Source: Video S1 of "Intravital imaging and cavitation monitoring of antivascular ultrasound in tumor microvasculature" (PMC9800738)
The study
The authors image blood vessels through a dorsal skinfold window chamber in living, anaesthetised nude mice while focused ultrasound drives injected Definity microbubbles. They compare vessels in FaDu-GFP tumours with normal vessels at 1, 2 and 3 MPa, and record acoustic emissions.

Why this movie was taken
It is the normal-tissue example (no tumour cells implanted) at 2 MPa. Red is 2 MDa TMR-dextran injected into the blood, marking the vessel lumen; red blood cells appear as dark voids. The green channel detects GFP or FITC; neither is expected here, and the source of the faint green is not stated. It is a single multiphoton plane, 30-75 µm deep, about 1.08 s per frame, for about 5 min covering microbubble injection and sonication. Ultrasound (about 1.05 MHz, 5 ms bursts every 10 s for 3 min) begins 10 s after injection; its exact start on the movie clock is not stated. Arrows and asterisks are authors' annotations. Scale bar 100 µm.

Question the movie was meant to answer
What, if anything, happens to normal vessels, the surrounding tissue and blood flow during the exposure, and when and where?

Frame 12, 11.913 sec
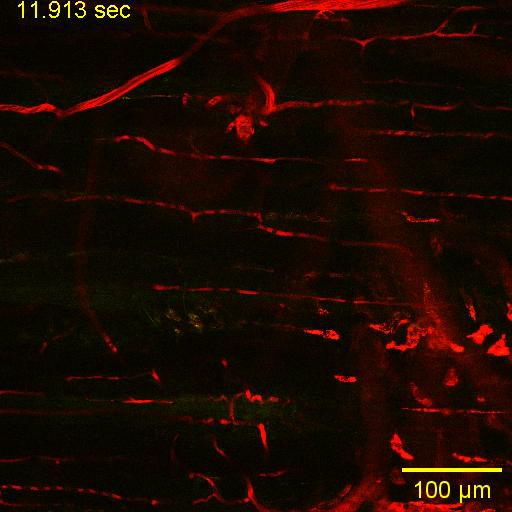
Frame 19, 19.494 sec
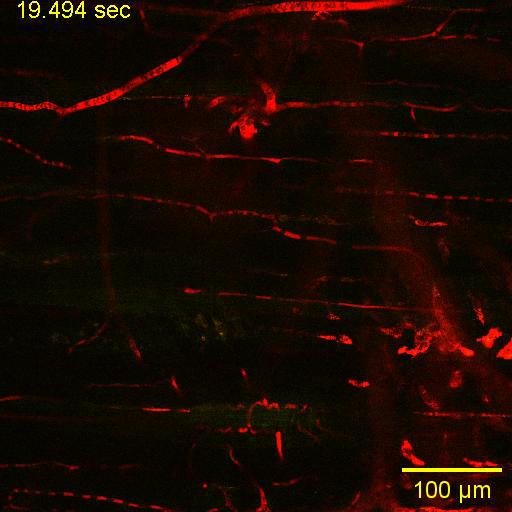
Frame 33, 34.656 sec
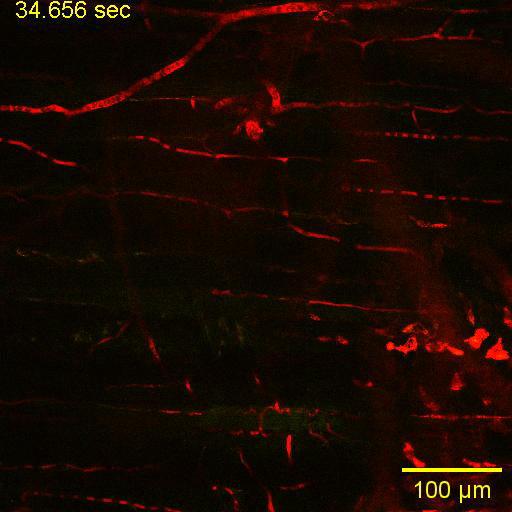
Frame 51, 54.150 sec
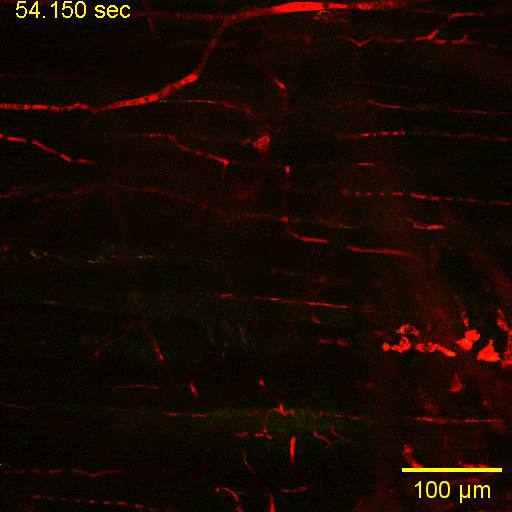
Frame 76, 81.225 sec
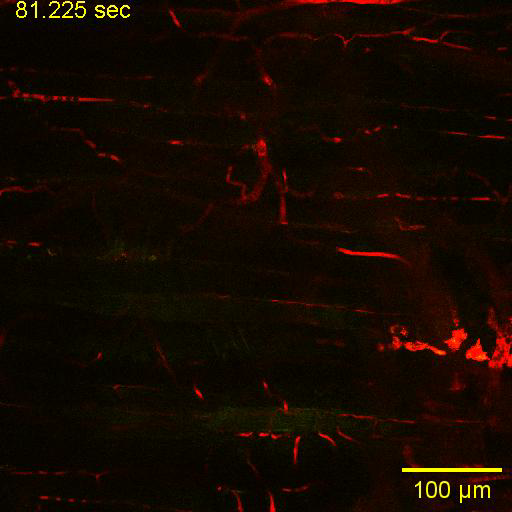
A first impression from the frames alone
Vessels stall one after another while staying open, after the first jolt in normal tissue. Seen (notes): red-cell streaks in the wide upper vessel break up within about 2 s of the jolt. One central capillary then freezes from about 16 s, the straight beaded capillary from about 23 s and the upper vessel from about 28 s, with partial restarts near 52-65 and 118-147 s. Lumens keep dextran and their outlines throughout. Inference: staggered, stop-and-go arrest with open lumens fits falling perfusion pressure from a spasming or squeezed feeder better than wall destruction. Lodged bubbles remain possible. This is a functional vascular shutdown in non-tumour tissue without visible rupture. The cause is unresolved, and no sham exposure is shown.

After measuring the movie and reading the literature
Normal capillaries stall in sequence after ultrasound
In one movie of non-tumour tissue, red cells in 6 of 9 traced small-vessel segments stopped moving one after another within about 22 seconds of the first ultrasound jolt while the vessels stayed dye-filled, an effect the authors already describe in outline as spasm with brief stoppage.

What cannot be settled comes first. No sham, baseline or second normal-tissue movie is supplied, no feeder arteriole is in plane and bubbles are unlabelled. The cause is therefore untested, and everything below is one field.

The stall itself is real. At frame 11-12 the field jumps about 15 px. I traced nine vessel segments with tissue motion followed. In six of nine, the moving red-cell pattern becomes a fixed barcode, at about 17, 24, 25, 28, 28-29 and 32 s. For the wide upper vessel, 28-29 s is read by eye; the strict criterion gives 39 s. A seventh faint segment slows. Two were already nearly still before the jolt. Irregular cell gaps keep their spacing for tens of frames, which rules out aliased flow. Streaks in the upper vessel break up within seconds (contrast 0.073 to 0.123), as the first reader said.

Stop-and-go is weaker. None of the six was shown to restart while tracked. A second shift at about 51-57 s changes the plane, so some 'restarts' are other vessels. Two right-hand vessels do flow at about 118-143 s and then freeze, and one lower vessel moves from about 260 s. Another segment is still static at the end.

Vessels stay dye-filled and the straight capillary keeps its width. The upper vessel narrows from 9.0 to 7.5 px and then reads 8.0 px, which is mild constriction or focus. Red haze in a central gap doubles at 13 s, so absence of leakage is not shown.

Staggered slowing after one jolt fits loss of upstream drive better than a plug in every vessel, but this is inference. Near-static capillaries also occur in the 1 MPa tumour movie before sonication, while its wide vessel keeps flowing, so capillary stillness alone is not proof of an ultrasound effect.

The paper largely has this. The movie's caption names an out-of-plane event, bulk vasospasm and brief cessation, and the discussion offers network effects and constriction. It does not give per-vessel timing. Its 3.1% normal shutdown at 2 MPa is scored by dye at 35 and 60 min, which does not count stalls during exposure. Slowing and constriction after ultrasound with bubbles are known in brain. The useful residue is small: endpoint scoring may leave arrest during exposure uncounted. That rests on six of nine chosen segments and needs sham movies and recovery in the same vessels.

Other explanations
1. Bubbles lodged in individual vessels, about 15%. For: bubbles are present, and lodging for 11 s is documented in a tumour vessel with larger bubbles (PMC10887035). Against: six separate segments stop, some with slowing, after one jolt. Unlabelled bubbles, so not excluded.
2. Venous or interstitial compression from displacement or extravasated fluid, about 15%. For: large sustained shift and central haze. Against: C3 width unchanged.
3. Systemic or bolus effect, or capillaries that stop spontaneously, about 10%. For: no sham, 2 of 9 segments still beforehand, and near-static capillaries in the 1 MPa movie before sonication. Against: six moving segments all stop after the jolt.
4. Frame-rate aliasing imitating arrest, under 3%. Irregular cell spacings persist for tens of frames in several vessels.
5. Plane change mistaken for restart: likely explains part of the 52-65 s 'restarts'. The 118-143 s movement in two vessels is real flow, but they are not among the six.

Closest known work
Nearest: PMC9800738 (opened; the source): same movie; spasm and brief cessation in words, network effect in general. Left as new here: only the timing for 6 of 9 segments and their persistence, in one field.
PMC10945333 (opened, passages): same group, chick membrane; reversals and flow-rate changes, shutdown not captured; cites shutdown within tens of seconds in mice. Differs in tissue and outcome.
PMC12486155 (opened, passages): mouse brain; reduced diameter and flow speed after ultrasound with bubbles, and it reviews microscopy with constrictions of 5-15 min and delayed dye perfusion. Differs in tissue, exposure, and no per-vessel arrest timing.
PMC10887035 (opened, passages): a bubble lodged 11 s in a tumour vessel; the rival mechanism.
Table S1 of the supplement lists a study with speed falls of 41-89% and direction changes; not opened.

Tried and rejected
Whole-field and 64 px patch correlations (a check returned nothing) are dominated by static outlines: the patch median in this movie moved only from 0.91 to 0.94. Burst detection gave clear events at about 11-12, 51-53 and 151 s but no regular 10 s train, so arrest could not be locked to bursts. Arrest order against network position: feeders are out of plane. Five keyword searches found no paper timing arrest vessel by vessel in normal muscle or skin; that is weak evidence of absence.

